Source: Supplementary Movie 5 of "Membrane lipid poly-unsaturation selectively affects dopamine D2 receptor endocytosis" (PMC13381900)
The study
The authors enrich HEK-293 cell membranes with polyunsaturated fatty acids (DHA or DPA) and test how receptors are taken up, comparing the D2 receptor with other cargoes.

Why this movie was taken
It illustrates the pulsed-pH assay on a constitutive cargo of clathrin-mediated endocytosis. A living HEK-293 cell expresses transferrin receptor tagged with Lime, filmed by TIRF microscopy, which shows the plasma membrane and about 100 nm beyond. The bath alternates every 2 s between pH 7.4 (left panel) and pH 5.5 (right panel). Acid quenches surface-exposed tag; tag sealed from the bath should stay bright. No agonist is described. Whether this cell received a fatty acid or vehicle is not stated. Images were taken at 0.5 Hz, so about 4 s per pair; methods give 300 s, which does not clearly match 100 frames. Scale bar length is not stated.

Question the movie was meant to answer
Where and when do receptor spots appear at pH 5.5, and how do they relate to the pattern at pH 7.4?

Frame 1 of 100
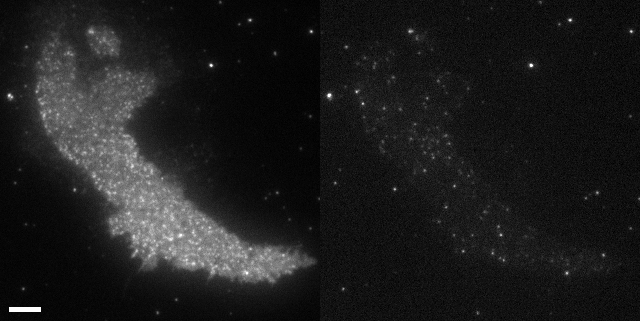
The transferrin receptor carries iron-loaded transferrin into cells without needing an agonist: its cytoplasmic tail binds the adaptor AP2, which gathers receptors into clathrin-coated pits. Dynamin then cuts the pits free as vesicles, and endosomes return most receptors to the surface. The Lime tag faces the bath while the receptor is at the surface and the vesicle lumen after scission, so alternating the bath pH asks whether each receptor cluster is still open to the outside. A freshly sealed vesicle keeps roughly neutral fluid and should stay bright in acid until its own lumen acidifies.

At this first pair, the cell already holds a large surface pool. At pH 7.4, TfR-Lime fills the adherent membrane, including spiky edge protrusions, as a diffuse pool studded with many small clusters, probably mostly clathrin-coated structures. At pH 5.5 most of this signal is lost, so most of the receptor is bath-exposed, diffuse and clustered alike. Sparse, dim spots remain across the footprint, candidates for sealed carriers. A single pair cannot separate new vesicles from older endosomes, recycling carriers or incompletely quenched clusters. Bright specks on the bare glass persist at both pH values, so acid resistance alone does not prove internalization.

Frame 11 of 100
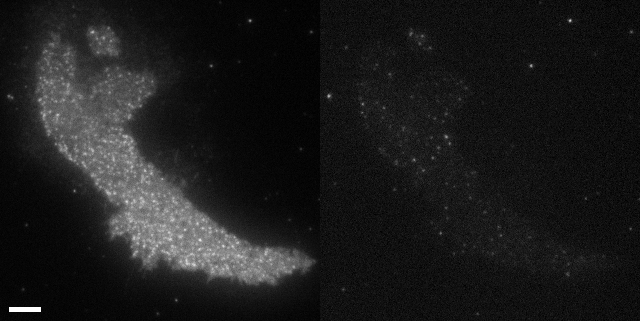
The cell keeps its receptor-rich surface while the acid-resistant spots turn over, as expected for constitutive traffic. Over these ten pairs, about 40 s at the stated rate, the footprint and the dense TfR-Lime clusters at pH 7.4 hold steady. At pH 5.5, many of the starting spots dim or disappear, while others appear. Some carriers stay put: one near the inner concave margin is already present in the first pair, peaks at frame 5 and is still bright at frame 11. The small separate adhesion patch, which starts with one very bright spot, now shows several dimmer ones.

New spots are the better candidates for freshly cut vesicles, though a recycling endosome drifting into the TIRF layer would look similar. The starting spots could be of any age. Lost spots probably mix vesicles moving deeper, lumens acidifying and carriers fusing back. Specks on the glass fade too, so bleaching contributes to the dimming, and fewer bright spots need not mean slower uptake. Surface clusters far outnumber acid-resistant spots, so most remain open to the bath at any moment.

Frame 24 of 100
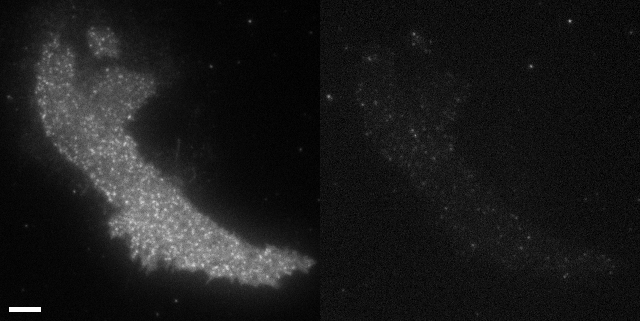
TfR-Lime carriers leave the membrane-proximal layer after very different stays, while the surface pool that supplies them stays nearly constant. The bright acid-resistant spot by the inner concave margin, visible since the first pair, drops abruptly between frames 12 and 13, after some 12 pairs (about 48 s at the stated rate). So sudden a loss fits inward movement, rapid acidification or fusion better than bleaching. In the small adhesion patch, a site that has held carriers since the start brightens around frame 17 and dims by frame 20. By frame 24 others stand out in the cell body and at the tip of the upper arm.

Carriers appear in many parts of the footprint, but several gather along the outer margin above its notch around frames 18 to 22, so arrivals may be locally grouped. Most new arrivals appear where a cluster was already present at pH 7.4, as expected if the cell cuts vesicles from existing coated pits, although the clusters are so dense that any one overlap could be chance. The stable footprint and clusters suggest that recycling roughly balances uptake. A thin, faint process beside the concave margin becomes clearer at pH 7.4, probably a filopodium or retraction fibre carrying receptor.

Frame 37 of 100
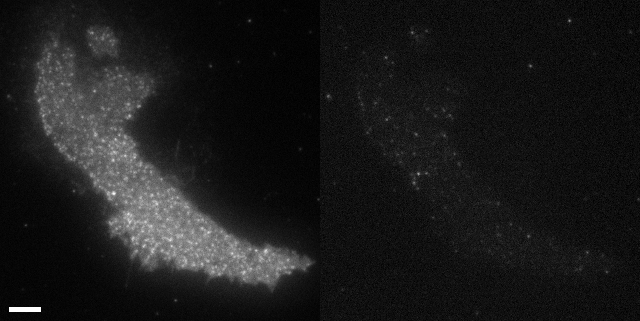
The cell keeps drawing TfR from its surface pool, and one uptake event can now be tied to a likely parent. At the notch in the outer margin, a receptor cluster has been growing at pH 7.4. At frame 30 an acid-resistant spot appears abruptly on it, fades over the next three or four pairs (about 12 to 16 s at the stated rate), and leaves the cluster as prominent as before. That is the pattern expected when one vesicle is cut from a larger coated site that survives. In fibroblasts, clathrin sites that persist after scission are well documented [PMC3062526]. Most of the cluster's receptor is still bath-exposed.

Other carriers stay longer. One at the tip of the upper arm remains through frame 36, about 12 pairs, and is gone at 37. Just above the notch, one appears at frame 27 with no prominent cluster there beforehand, brightens sharply at frames 34 and 35, and is joined by neighbours. A site without a clear parent suggests an endosome arriving or tethered there more than repeated scission.

At frame 30, TfR-Lime also flares in the lower body at pH 7.4 for a single pair, with nothing comparable in acid. Such a flash fits a recycling carrier fusing and exposing its quenched tag to neutral fluid.

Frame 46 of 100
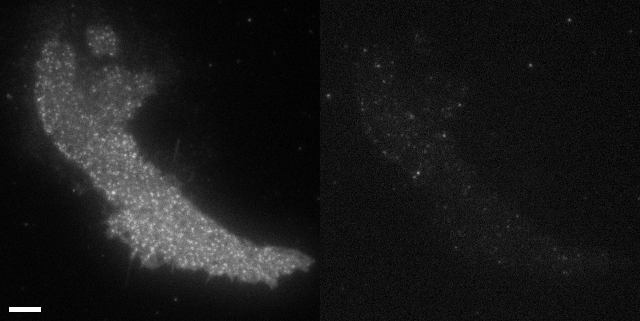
The cell keeps turning over TfR carriers and, at the start of this interval, probably returns receptor to the surface. At frame 38, TfR-Lime flares at pH 7.4 in the upper arm without an acid-resistant partner, then weakens over about four pairs (roughly 16 s at the stated rate), as expected when a quenched recycling carrier fuses and its receptors spread into the membrane.

Acid-resistant spots show a wide range of lifetimes. In the small adhesion patch one is bright from frames 39 to 41 and gone at 42. A short row in the cell body, toward the outer margin, stands out at frames 40 and 41, then thins. The group above the notch shrinks over these nine pairs to one main bright spot with a dim neighbour; the main spot is the carrier present since frame 27. A spot by the inner concave margin also remains throughout. Carriers this steady are probably tethered endosomes or vesicles that acidify slowly.

The cluster at the notch stays prominent and now has no acid-resistant spot above it, so after the event at frame 30 it is again open to the bath. The cell dims slightly at pH 7.4, the upper inner lobe somewhat more than the rest, perhaps because its membrane lifts from the glass; this need not mean receptor loss.

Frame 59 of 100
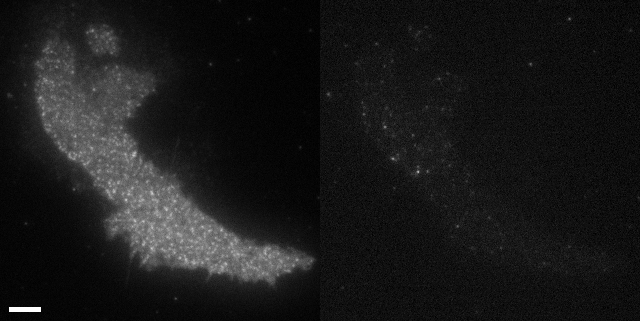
The cell keeps one sealed TfR carrier in place above the notch, adds another nearby, and may also be returning receptor to the surface. The main acid-resistant spot, present since frame 27, stays bright with fluctuations, a stay of over 30 pairs (more than 2 min at the stated rate). Newly cut vesicles in such assays usually show only transiently, so a resident endosome is the likelier identity. A second spot appears abruptly at frame 55 farther along the margin, over a small ring-like surface cluster that was already there, which better fits scission. Others join by frame 59.

Two flares at pH 7.4 lack a comparable flare in acid. The stronger, at frame 56, is on the outer edge of the upper arm and is nearly gone one pair later; the other, at frame 57, is beside the ring-like cluster and is gone by frame 58, while the ring remains. The extra receptor was probably bath-exposed, as when a recycling carrier fuses and its quenched tag meets neutral fluid. Single sampled flashes cannot prove exocytosis.

The notch cluster loses prominence by about frame 53 with no new acid-resistant spot on it, so its receptor probably dispersed or left in vesicles too dim to see. The carrier by the inner concave margin has also faded.

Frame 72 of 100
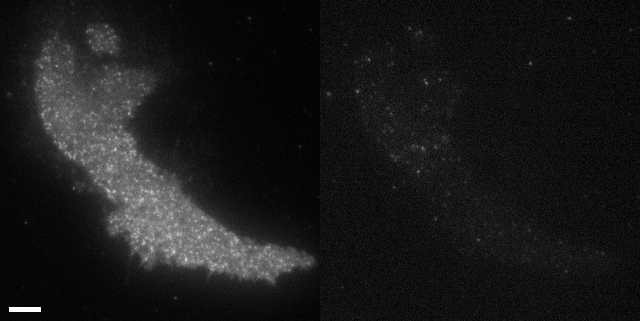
The cell loses some of its outer-margin TfR carriers and gathers others deeper in the body while its surface pool holds. The second outer-margin spot, over the ring-like cluster, drops by about frame 65. The resident carrier above the notch stays bright through frame 71 and dims by roughly a third at frame 72 without leaving. Other acid-resistant spots gather in the cell body from about frame 63, forming a short row by frame 72; two more show in the upper inner lobe, one of them arriving at frame 70 where no cluster was visible. Whether carriers moved inward or new ones arose cannot be told at this sampling.

Bright spots are now almost all in the upper half, though surface clusters are about as dense in the lower arm. Cluster density alone therefore does not predict where carriers accumulate, perhaps because endosomes collect under the cell body; most newly arriving spots nevertheless sit on an existing cluster.

In mid-body, TfR-Lime flares at frame 68 over an existing cluster at pH 7.4, with a halo spreading around it, and is back to its former level by frame 69. No acid-resistant spot matches it. That is another candidate for recycling exocytosis, though brief clustering of surface receptor would also fit.

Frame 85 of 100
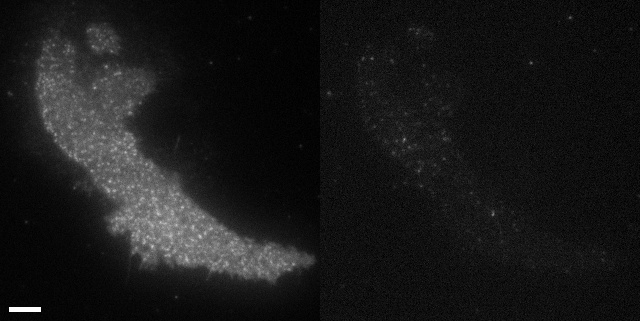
The cell seals TfR in the lower body at a site that already held a surface cluster. An acid-resistant spot near the level of the notch, only faint up to frame 82, brightens at frame 83, peaks at 84 and is among the brightest in the cell at 85. The cluster beneath it had been visible at pH 7.4 for more than ten pairs, so scission there is the best reading, although the earlier faint signal leaves room for a carrier approaching from deeper.

Other carriers are lost. One on the outer edge of the upper arm is bright from frame 72 to 74 and gone by 76. The brighter one in the upper inner lobe lasts to frame 80 and vanishes by 81. The resident carrier above the notch persists, dimmer than before.

At the lobe's upper edge, a prominent TfR-Lime cluster carries a dim acid-resistant spot between frames 79 and 85. Part of its receptor may be sealed while much stays open, although chance overlap is possible. Brief flares at pH 7.4 without acid-resistant partners, at frame 74 on the outer edge of the upper arm and at frame 80 in the upper body, fit recycling carriers fusing. Elsewhere the surface pool looks unchanged.

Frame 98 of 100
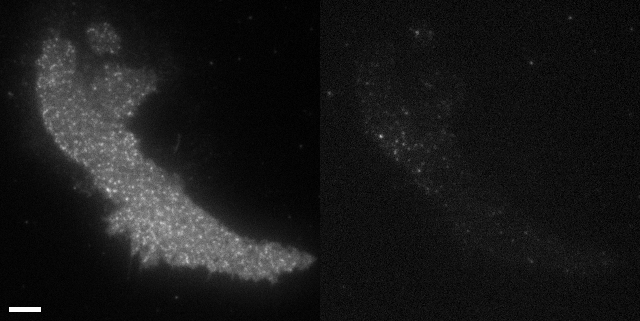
The cell refills its outer-margin group of sealed TfR carriers while the surface pool holds. By frame 89 several acid-resistant spots strengthen there, one lasting through frame 98, alongside the resident carrier above the notch, which has been present since frame 27. At frame 98 a much brighter one flares up where only a dim spot showed at frames 96 and 97 and no bright surface cluster preceded it. A long-lived resident and arrivals without a clear parent favour a local endosome group, with scission nearby adding to it.

In the lower body, the acid-resistant spot dims sharply by frame 87 and is only faint by 89, and the surface cluster at its site fades by about frame 90. Loss of the cluster after sealing is the pattern of a pit consumed by its own scission, in contrast to the notch cluster that survived its event at frame 30. In the small adhesion patch, one spot strengthens by frame 94 and persists. The dim spot at the inner lobe's upper edge is gone after frame 86, leaving its cluster open; another carrier shows nearby from frames 88 to 93.

A cluster at the very edge of the notch, next to the earlier one, is prominent at pH 7.4, with dim acid-resistant spots over both, so this stretch of membrane keeps hosting coated structures. Flares at pH 7.4 at frame 92 in the upper arm and frame 95 in mid-body again fit recycling exocytosis.

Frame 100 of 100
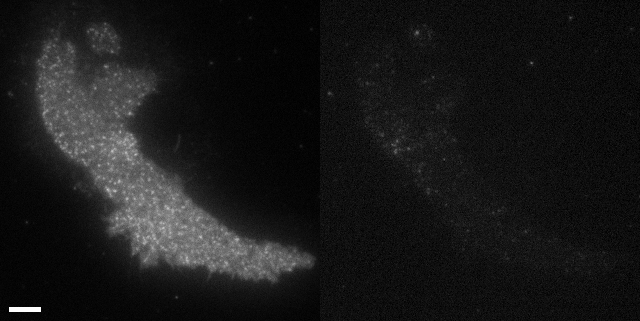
The cell loses its newest bright carrier at the outer margin while the surrounding sealed group remains, dimmer. The acid-resistant spot that flared at frame 98 is still bright at frame 99 and only a faint remnant at frame 100, a bright phase of two pairs (about 8 s at the stated rate). Glass specks dim only slightly, so bleaching or defocus cannot explain so large a loss. At pH 7.4 the site is still bright at frame 100, so if the neutral image precedes the acid one in each pair, the carrier was still there 2 s earlier. It then acidified, moved out of the TIRF layer or opened to the bath; the movie ends before another neutral image could tell these apart. The carrier in the small adhesion patch persists.

The surface pool and footprint hold, and the clusters at the notch remain mostly open to the bath. Across the movie, sealed carriers come and go beneath a nearly steady receptor supply, and about two thirds of clean new arrivals sit where a surface cluster already stood, roughly twice the proportion at nearby positions. That supports scission from existing coated sites, with uptake balanced by recycling. The movie cannot show a fatty-acid effect, because the cell's treatment is not stated.

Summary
Transferrin receptor (TfR) cycles continuously. AP2 gathers it into clathrin-coated pits, dynamin seals them into vesicles, and endosomes return it to the surface. Throughout the movie (100 pairs, about 400 s at the stated rate, though methods suggest 300 s), the cell keeps a nearly steady, clustered surface pool at pH 7.4, dimming by about 13%, which bleaching could explain. Most of this signal is lost at pH 5.5, so most receptor remains bath-exposed.

Beneath it, sparse acid-resistant spots turn over. Bright ones typically last about five pairs (some 20 s), but the range is wide: the spot at frames 98–99 is bright for two pairs, one by the inner concave margin for 12, and one above the outer-margin notch stays from frame 27 to the end. Spots gather along the outer margin around frames 18–22, 33–37, 55–59 and 89–100, and in mid-body by 72. At least eight brief neutral-pH flares without acid-resistant partners, the clearest at frames 30, 38, 56 and 57, may be recycling exocytosis. The steady surface suggests uptake balanced by recycling, although neither rate was measured.

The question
The movie answers much of it. Acid-resistant spots appear throughout, across the main footprint and small adhesion patch, and are far sparser than the pH 7.4 clusters. New ones arise preferentially on clusters that already existed: of about 215 clean arrivals, 69% sit on a surface cluster seen over the preceding pairs, against 32% for positions a few pixels away. About three quarters of those parent clusters are still present 30–50 s later, so most survive. Two examples can be followed: at the notch a spot appears at frame 30 and the cluster remains; in the lower body a spot brightens at 83–85 and its cluster is gone by about 90. Both patterns are known for clathrin sites in fibroblasts [PMC3062526].

Cluster density alone does not set where sealed carriers accumulate: the lower arm is about as rich in clusters but has fewer bright spots, especially late. Some carriers, including the resident one and that of frame 98, have no clear parent and are probably endosomes. Dense clusters still make any single overlap uncertain.

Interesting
1. One sealed carrier stays above the notch from frame 27 to the end (about 290 s), with others gathering around it. It began without a prominent parent cluster, so a resident endosome is likelier than repeated scission. I am confident of its persistence, less of its identity, because recycling endosomes are usually acidic enough to quench such tags. Co-imaging clathrin, dynamin, Rab5 and Rab11, with acute dynamin inhibition, would test it.

2. The notch cluster grows, hosts an acid-resistant spot at frames 30–33, survives, and fades by 53, while a neighbouring cluster at the very edge is prominent late. It may be a plaque or long-lived pit that buds vesicles without being used up. Confidence is fairly high for the event and low for the structure. AP2 and clathrin imaging, then correlative electron microscopy, could tell.

3. The neutral-pH flares, one of which weakens over about four pairs at frames 38–41, may be recycling vesicles exposing quenched tag to neutral fluid. Confidence is moderate, because brief surface clustering could look similar. Faster imaging at constant pH 7.4 with Rab11 or a vesicle SNARE, plus acute block of fusion, would test this.

